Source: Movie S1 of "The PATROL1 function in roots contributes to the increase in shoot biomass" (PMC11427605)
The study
PATROL1 is a MUN-domain protein known from stomata, where it is linked to delivery of the proton pump AHA1 to the plasma membrane. It is also expressed in other shoot and root tissues. The authors use a loss-of-function mutant, an overexpressor, grafting and live imaging to ask what it does in roots.

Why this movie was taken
It is part of the description of where PATROL1 is inside root cells, for comparison with stomatal cells. The plants are a transgenic line carrying GFP-tagged PATROL1; no drug treatment is stated for this movie. One grey-scale panel: brighter means more GFP-PATROL1 signal. According to the methods, fluorescent proteins were imaged in confocal sections with a spinning disc microscope and a 100x objective. Frames are 500 ms apart, 60 frames, 30 s in total. No clock or scale bar is visible in the frames; the root zone, cell layer and seedling age are not given for this movie.

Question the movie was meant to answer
How is GFP-PATROL1 distributed in root cells, and does that distribution change over seconds?

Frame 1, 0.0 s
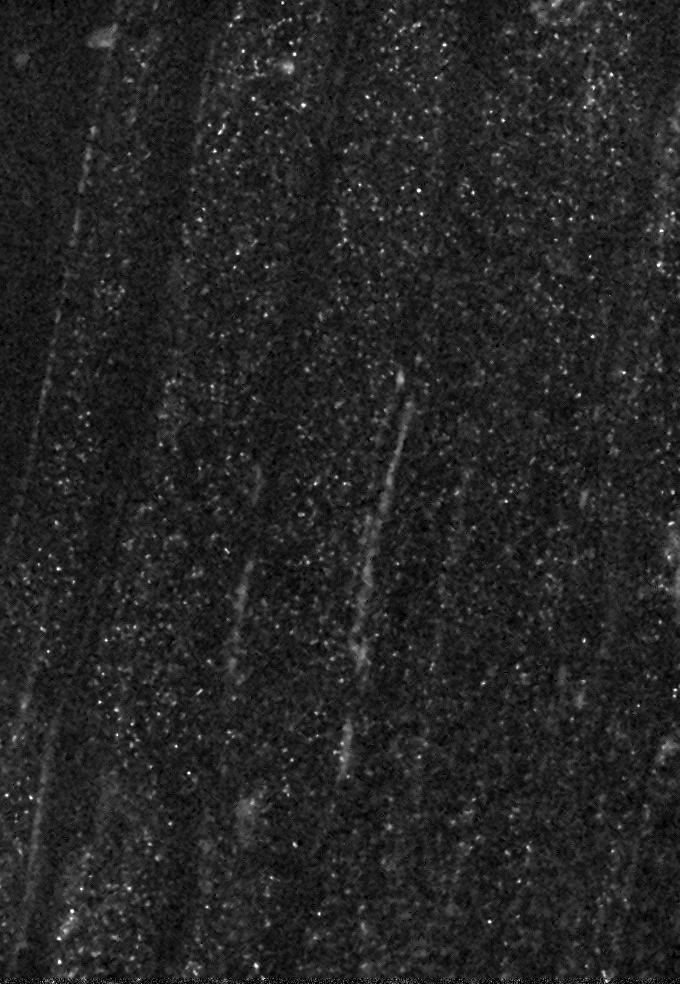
These are probably elongated root cells in parallel files, each with a thin layer of cortical cytoplasm pressed by the vacuole against the plasma membrane and wall. New membrane proteins such as proton pumps reach that membrane by exocytosis: vesicles arrive, are tethered, and fuse through SNARE proteins. PATROL1's MUN domain resembles that of animal Munc13, which prepares SNAREs for fusion. In stomatal cells PATROL1 is linked to AHA1 delivery, and in other Arabidopsis cells it has been found briefly at sites of cellulose synthase insertion.

Here GFP-PATROL1 is concentrated in hundreds of discrete puncta of unequal brightness, scattered over the cell faces above a weak diffuse signal. This spread suggests that the focal plane grazes the outer cortex and that PATROL1 gathers at many small sites instead of coating the membrane evenly. Fainter streaks along the cell axis are probably side boundaries or cytoplasm seen edge-on, and the darker bands are probably where the cortex leaves focus.

One frame cannot tell membrane-docked sites from passing vesicles or other small compartments, and some of the faintest specks may be camera noise. The coming 30 s test whether puncta stay, travel, or appear and vanish in place, as expected of transient membrane recruitment. No cargo or fusion is labelled, so delivery itself remains unseen.

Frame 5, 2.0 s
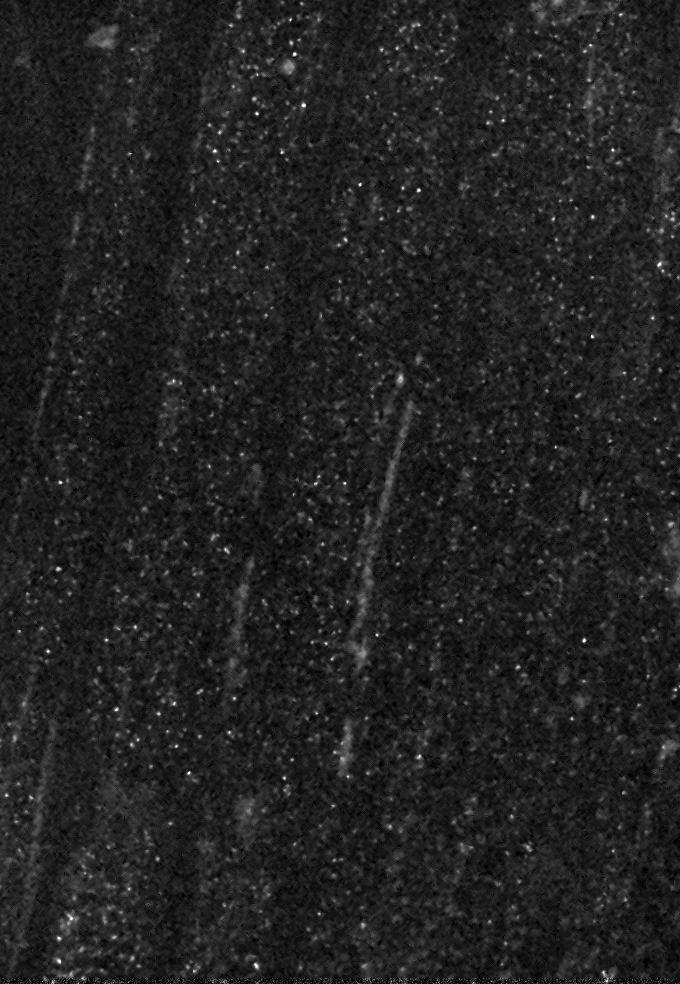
PATROL1 stays at most of its bright cortical sites through the first 2 s, while a minority lose it. About nine in ten bright puncta of 0.0 s are still in place at 2.0 s with more than half their brightness, and only about one in twenty has gone completely. On the cell faces above the long axial streak, one bright punctum fades over about 1 s and a neighbour is lost soon after, yet others hold position. Because the lost ones were already present when recording began, their full stays are unknown. I see no puncta streaming along the cell axis, and the cell boundaries do not shift, so sample drift does not explain the losses.

Staying put and then vanishing suggests that PATROL1 is held at anchored sites, probably at the plasma membrane, and later released. That fits tethering or SNARE priming better than vesicles carried by cytoplasmic streaming. Small compartments leaving the focal plane could look similar, and the faintest flicker is within noise. With so few losses in 2 s, typical stays must be well above 2 s.

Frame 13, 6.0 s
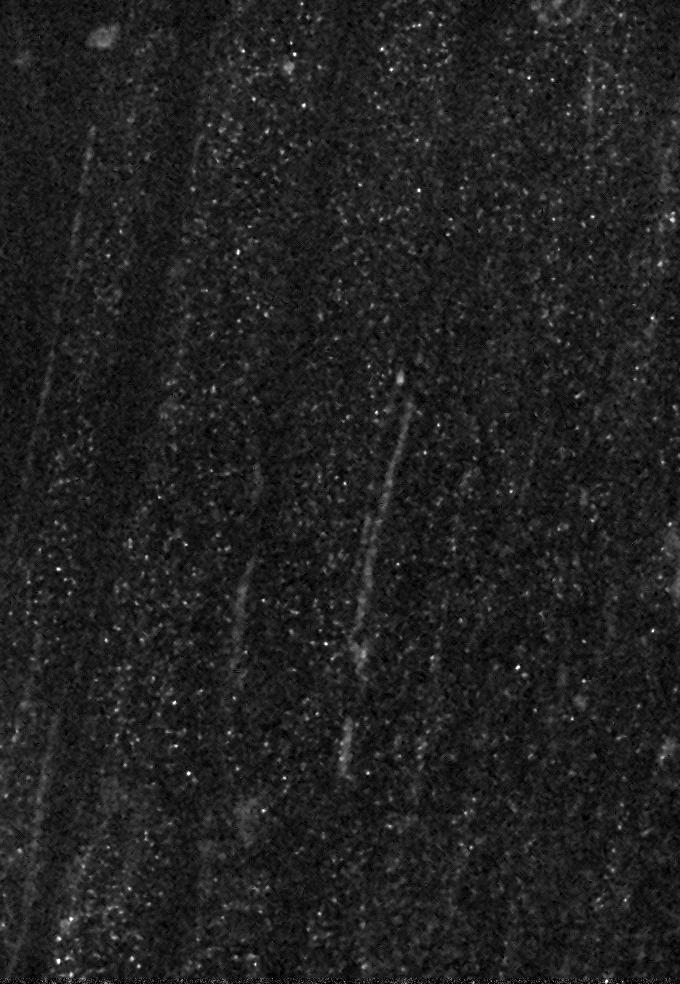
PATROL1 exchanges at the cortex over several seconds, and most of the pattern survives this interval. About three-quarters of the bright puncta of 2.0 s are still in place at 6.0 s, while about one in seven has gone and a few bright ones have appeared on the same cell faces. Turnover is therefore real but slower than a complete replacement in 4 s, with stays probably around ten seconds.

Dwell times differ. On the faces beyond the tip of the long axial streak, one punctum is bright to 4.5 s and gone by 5.0 s, while another holds its exact place with nearly steady brightness for the full 4 s. The longer-lived sites could be docking points where vesicles wait, or where molecules replace one another, though a few perfectly fixed specks might be hot camera pixels.

The axial streaks and the larger body at that tip stay put, so they are not part of this turnover. I see no directed runs. The whole field dims slightly, probably through bleaching, so I cannot say from these counts that recruitment and release exactly balance.

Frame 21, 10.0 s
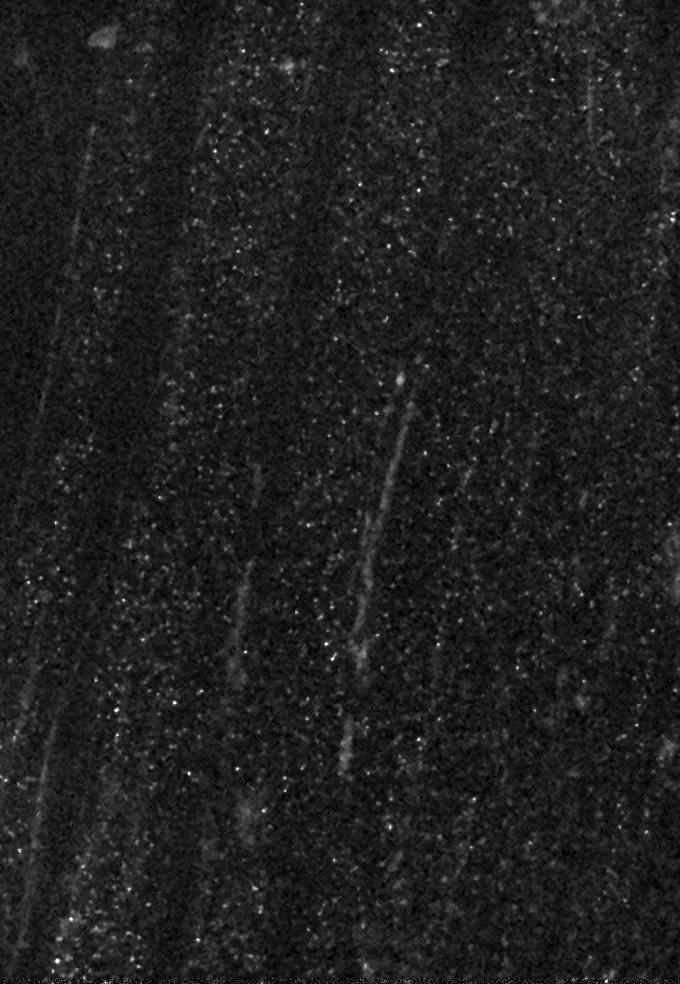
GFP-PATROL1 keeps cycling on and off the root cell cortex, with no sign of gathering at one end of a cell, and some of its sites now show how it arrives and leaves. Near the right-hand file boundary, a punctum in place since the start is bright to 7.0 s and gone by 7.5 s. On the adjoining cell face another, also present from the start, is clear at 6.0 s and gone by 7.0 s. In contrast, a site beyond the tip of the long streak brightens gradually, from faint at 2 s to strong by 9–10 s. Slow build-up followed by loss within a second suggests that PATROL1 accumulates at a fixed site and is then let go together. A compartment drifting through focus, or gradual bleaching of many molecules, would be less likely to switch off so sharply, though a compartment departing quickly could.

Other sites persist: one bright site beyond the streak has the same place and strength at 6 and 10 s, as do about three-quarters of the bright puncta. The axial streaks and the body at the streak tip also stay. Bright puncta remain similarly abundant over this interval. Whether any visit ends in fusion is unknown.

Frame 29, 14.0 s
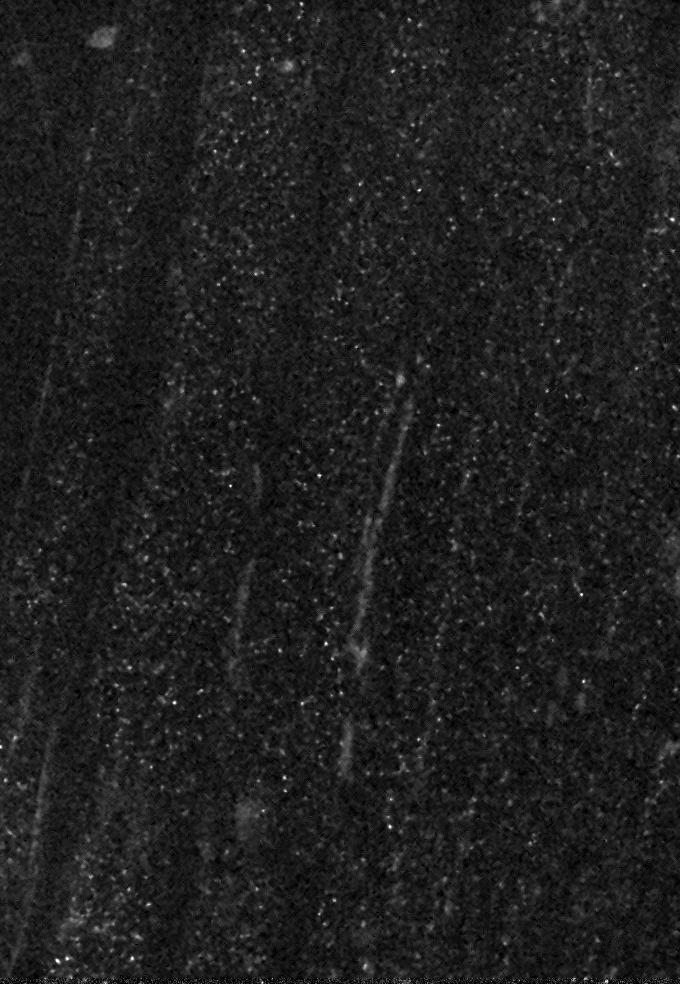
PATROL1 continues to exchange at the root cell cortex, and some sites have now held it since the recording began. Beside the faint body on the right-hand cell face, one punctum has been in place for all 14 s, varying in brightness without visible travel. Beside the base of the long axial streak, another stays steadily bright over the same time, and one below the short streak also lasts.

Other sites complete a cycle. A short way below that base, a punctum that had strengthened slowly since about 4 s peaks near 13.0 s and is lost by 14.0 s. In a file to the left, another builds from almost nothing at about 2 s to full strength by about 10 s, holds to 13.0 s and is gone by 14.5 s. Gradual filling and quick emptying is what accumulation of molecules at a docking site, ended by a single release, would look like. Departure of a whole small compartment would look the same, and neither can be told apart without a cargo or membrane marker.

The field, streaks and puncta dim together a little, so mild bleaching reduces the count of bright puncta; it would not by itself give these sharp individual losses after a slow rise.

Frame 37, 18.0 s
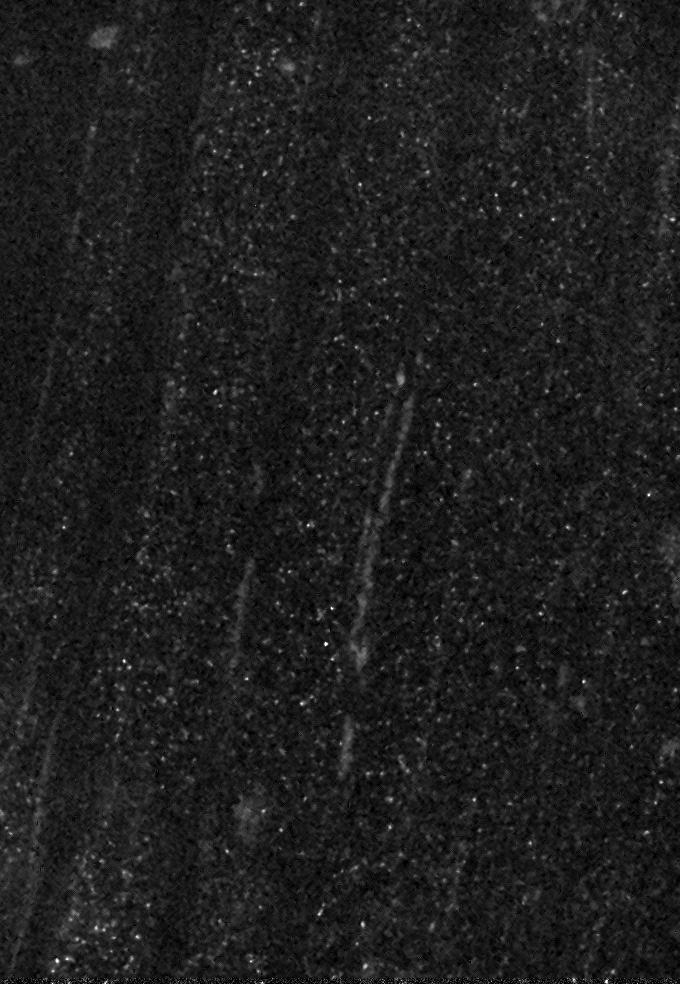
PATROL1 still turns over at the root cell cortex, and its longest-held sites have now kept it for 18 s. The punctum beside the faint body on the right-hand cell face and the one beside the base of the long axial streak, both present since 0.0 s, are still in place and bright at 18.0 s. On the right-hand face farther up from the body, a site that became clear at 7.5 s stays bright to 17.0 s, weakens at 17.5 s and barely stands out at 18.0 s. Another on that side, nearer the long streak, is bright at 16.0 s after being visible from the start and is gone by 17.0 s. So stays of about ten seconds are ordinary here, and they usually end within about a second.

In other work, foci of the exocyst, the vesicle-tethering complex, last around 10 s at the membrane of root epidermal cells (PMC10264680). A similar stay for PATROL1 would suit a partner in tethering, but no exocyst marker is present to show that they share sites.

A short curved thread beside the short streak is clear at 17.5 and 18.0 s, possibly a small membrane compartment or a few adjacent sites. I still see no sustained runs along the cell axis.

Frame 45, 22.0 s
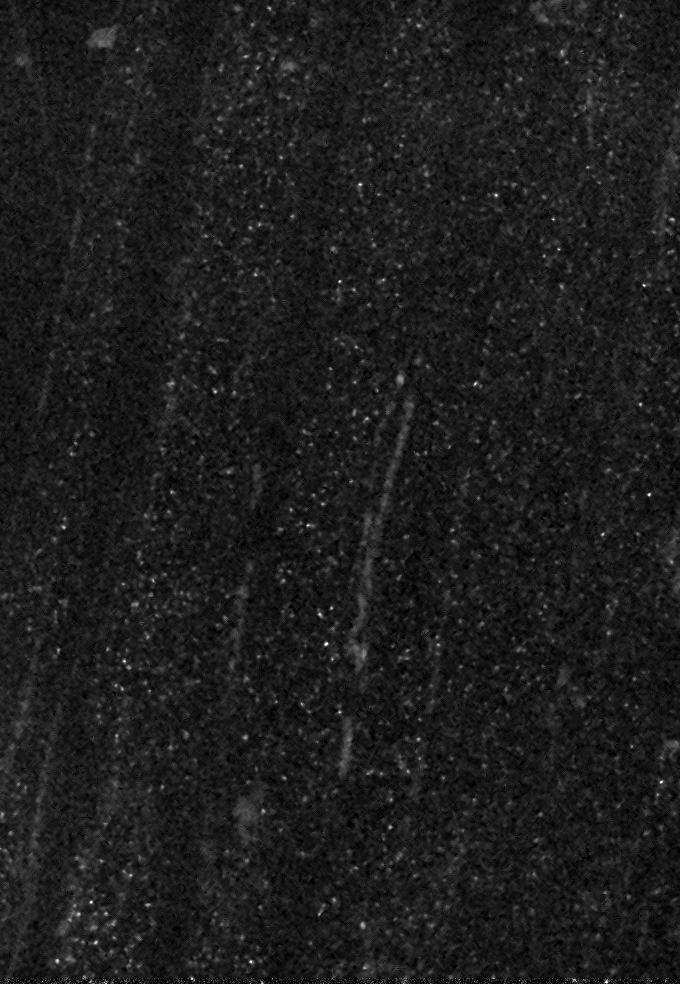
PATROL1 has now left one of its longest-lived cortical sites, so even these stays end. The punctum beside the faint body on the right-hand cell face, visible since 0.0 s, is bright at 18.0 s, weaker at 19.0–19.5 s and lost by 20.0 s, a stay of at least 19.5 s. It does not slide away, which favours release in place, though exit from focus remains possible. The site beside the base of the long streak holds on. Below that base, a site that has been bright since 14.0 s weakens after 21.0 s but is still visible at 22.0 s.

Farther down, several puncta lie in a shallow arc at 18.0 s. Most are still there at 20.0 s, and some have dropped out by 22.0 s while those at its lower end remain. They might share a membrane strand or cytoskeletal track, but chance alignment is possible.

The curved thread persists near its place, though less continuous. A faint axial line beside the long streak comes and goes, probably a cell edge near focus. Puncta look somewhat weaker overall, and the streaks dim too, as expected of mild bleaching; about three-quarters of the bright puncta of 18.0 s nevertheless remain, so the pace of exchange has not visibly changed.

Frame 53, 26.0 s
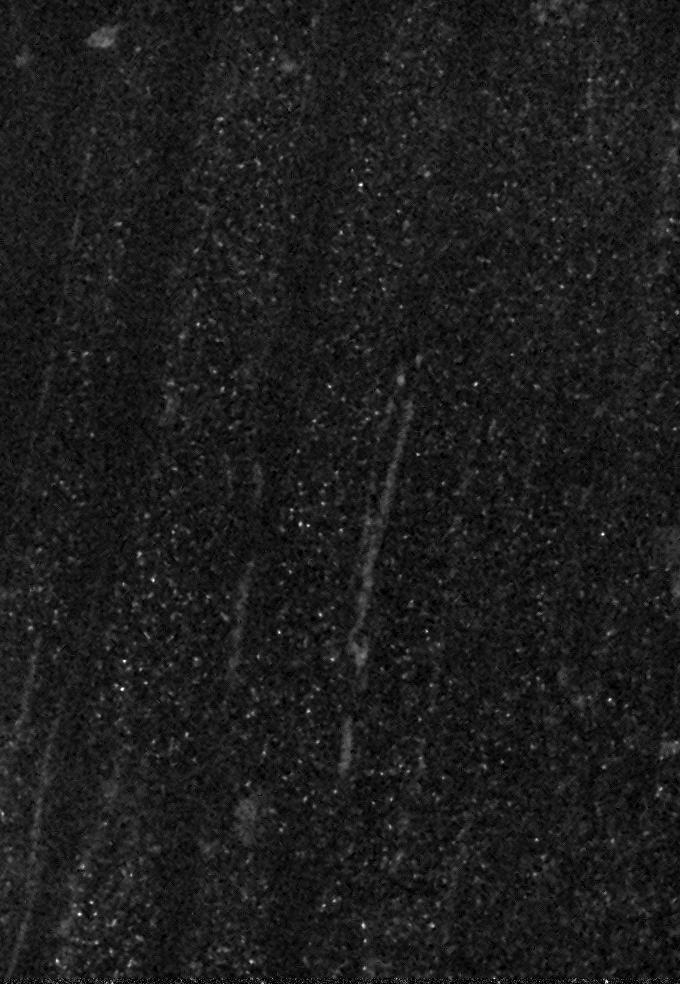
PATROL1 leaves its other long-held site abruptly while exchange continues elsewhere. The site beside the base of the long axial streak has been visible since 0.0 s with almost constant strength; it is still bright at 25.5 s, weak at 26.0 s and does not move. A stay of more than 25 s that ends within about half a second suggests slow or repeatedly renewed binding followed by a single release, and rules out a permanently faulty camera pixel. On a face beyond the streak tip, one site that built up after 14 s persists.

Beside the lower end of the short streak, several puncta form a row across the cell axis. One member is old, but others have strengthened over the preceding ten seconds, so the row has filled in; individual members vary in brightness. These sites may share a cortical track or a transverse cell edge, but neither is labelled. The nearby curved thread has lost its clear outline, so it was not a lasting structure.

Puncta look sparser on the upper faces. The axial streaks have dimmed as well, though less, so bleaching probably explains most of this with a small focus change possible; I would not infer reduced recruitment.

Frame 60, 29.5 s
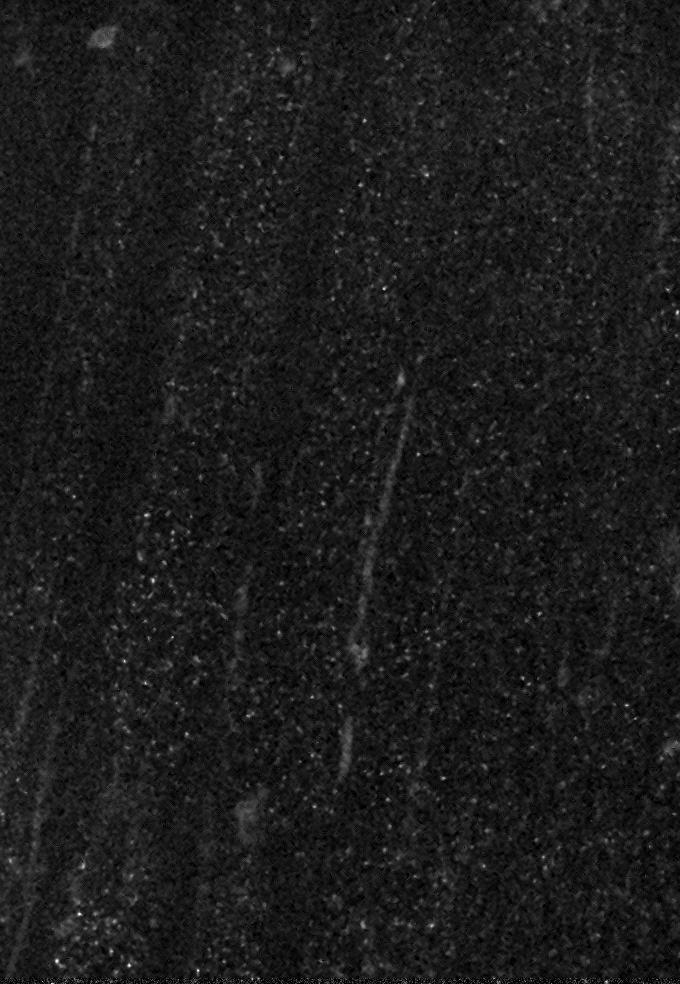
PATROL1 is still exchanging at the root cell cortex as the recording ends. On the right-hand cell face, one site that built up gradually after about 20 s is brightest at 27.0 s, still strong at 27.5 s and lost at 28.0 s. Another nearer the faint body, bright from 26.0 s, holds to 28.0 s and is gone by 29.0 s. Neither slides away first. On a face beyond the streak tip, a site held for more than ten seconds is weaker but still visible at 29.5 s.

Some puncta in the lower left-hand file keep their places, and the axial streaks remain. Faint axial threads on the right-hand faces come and go, perhaps cytoplasmic strands or cell edges crossing the focal plane.

Over 30 s, PATROL1 occupies scattered sites from a second or two to more than 25 s, most often around ten. Among bright sites seen from arrival to loss, most gain signal over several seconds and lose it within about one. That fits gradual accumulation and concerted release at docking sites, but cargo and fusion are unseen, and departure of a small compartment would look alike. Puncta and streaks have dimmed together, so bleaching keeps me from giving a true release rate.

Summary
PATROL1 probably works where secretory vesicles dock at the plasma membrane. Its MUN domain suggests that it helps tether vesicles or prepare SNAREs for fusion, and in stomata it is linked to AHA1 delivery. In these root cells, GFP-PATROL1 forms hundreds of puncta over what are probably outer cortical faces, above a weak diffuse signal (0.0 s). The puncta stay in place and turn over on a scale of about ten seconds: roughly nine in ten bright ones remain after 2 s, three-quarters after 4 s, and about half of the pattern after 11 s. Some sites last longer: one beside the faint body on the right-hand face is present from 0.0 s and gone by 20.0 s, and another beside the base of the long axial streak holds from 0.0 to 25.5 s and is lost at 26.0 s. Sites typically brighten over several seconds and go dark within about one. No sustained runs along the cell axis are visible. Exchange continues to 29.5 s, although puncta and streaks dim together, probably through bleaching. The axial streaks, probably cell edges, persist.

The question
The movie answers this partly. Distribution is clear: GFP-PATROL1 occupies scattered cortical puncta rather than an even coat, with weaker diffuse and cell-edge signal (0.0 s). It also changes over seconds, though gradually: most puncta are shared between 0.0 and 2.0 s and between 2.0 and 6.0 s, while few bright ones survive from 0.0 to 29.5 s, and the overall scattered pattern remains. Stationary build-up and sudden loss favour recruitment and release at fixed sites, but small compartments arriving and departing could look alike. Without a membrane, cargo or fusion marker, the movie cannot show docking or delivery. Dimming prevents a reliable release rate, and the comparison with stomatal cells needs a matching recording.

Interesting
First, arrival and loss differ. Among bright sites whose whole visit was seen, most gained signal more slowly than they lost it, over about 4–5 s against about 1 s; the site on the right-hand face that peaks at 27.0 s and is gone at 28.0 s is an example. PATROL1 may accumulate until a vesicle fuses and then disperse at once, or a coated compartment may leave. I am fairly sure of the asymmetry, not of its cause. Faster imaging with labelled AHA1 or a fusion sensor would test it.

Second, PATROL1 stays from a second or two to more than 25 s, most often around ten. Exocyst foci in root epidermal cells are reported to last around 10 s (PMC10264680), so the two might work at the same sites. Two-colour imaging would show whether they arrive and leave together.

Third, puncta beside the short streak's lower end form a row across the cell axis that fills in after about 12 s, and others form a brief arc around 18.0 s. Cortical microtubules might position them, as cellulose synthase vesicles are docked there with PATROL1's help (PMC10656550). This is a guess; a microtubule marker and oryzalin treatment would test it.

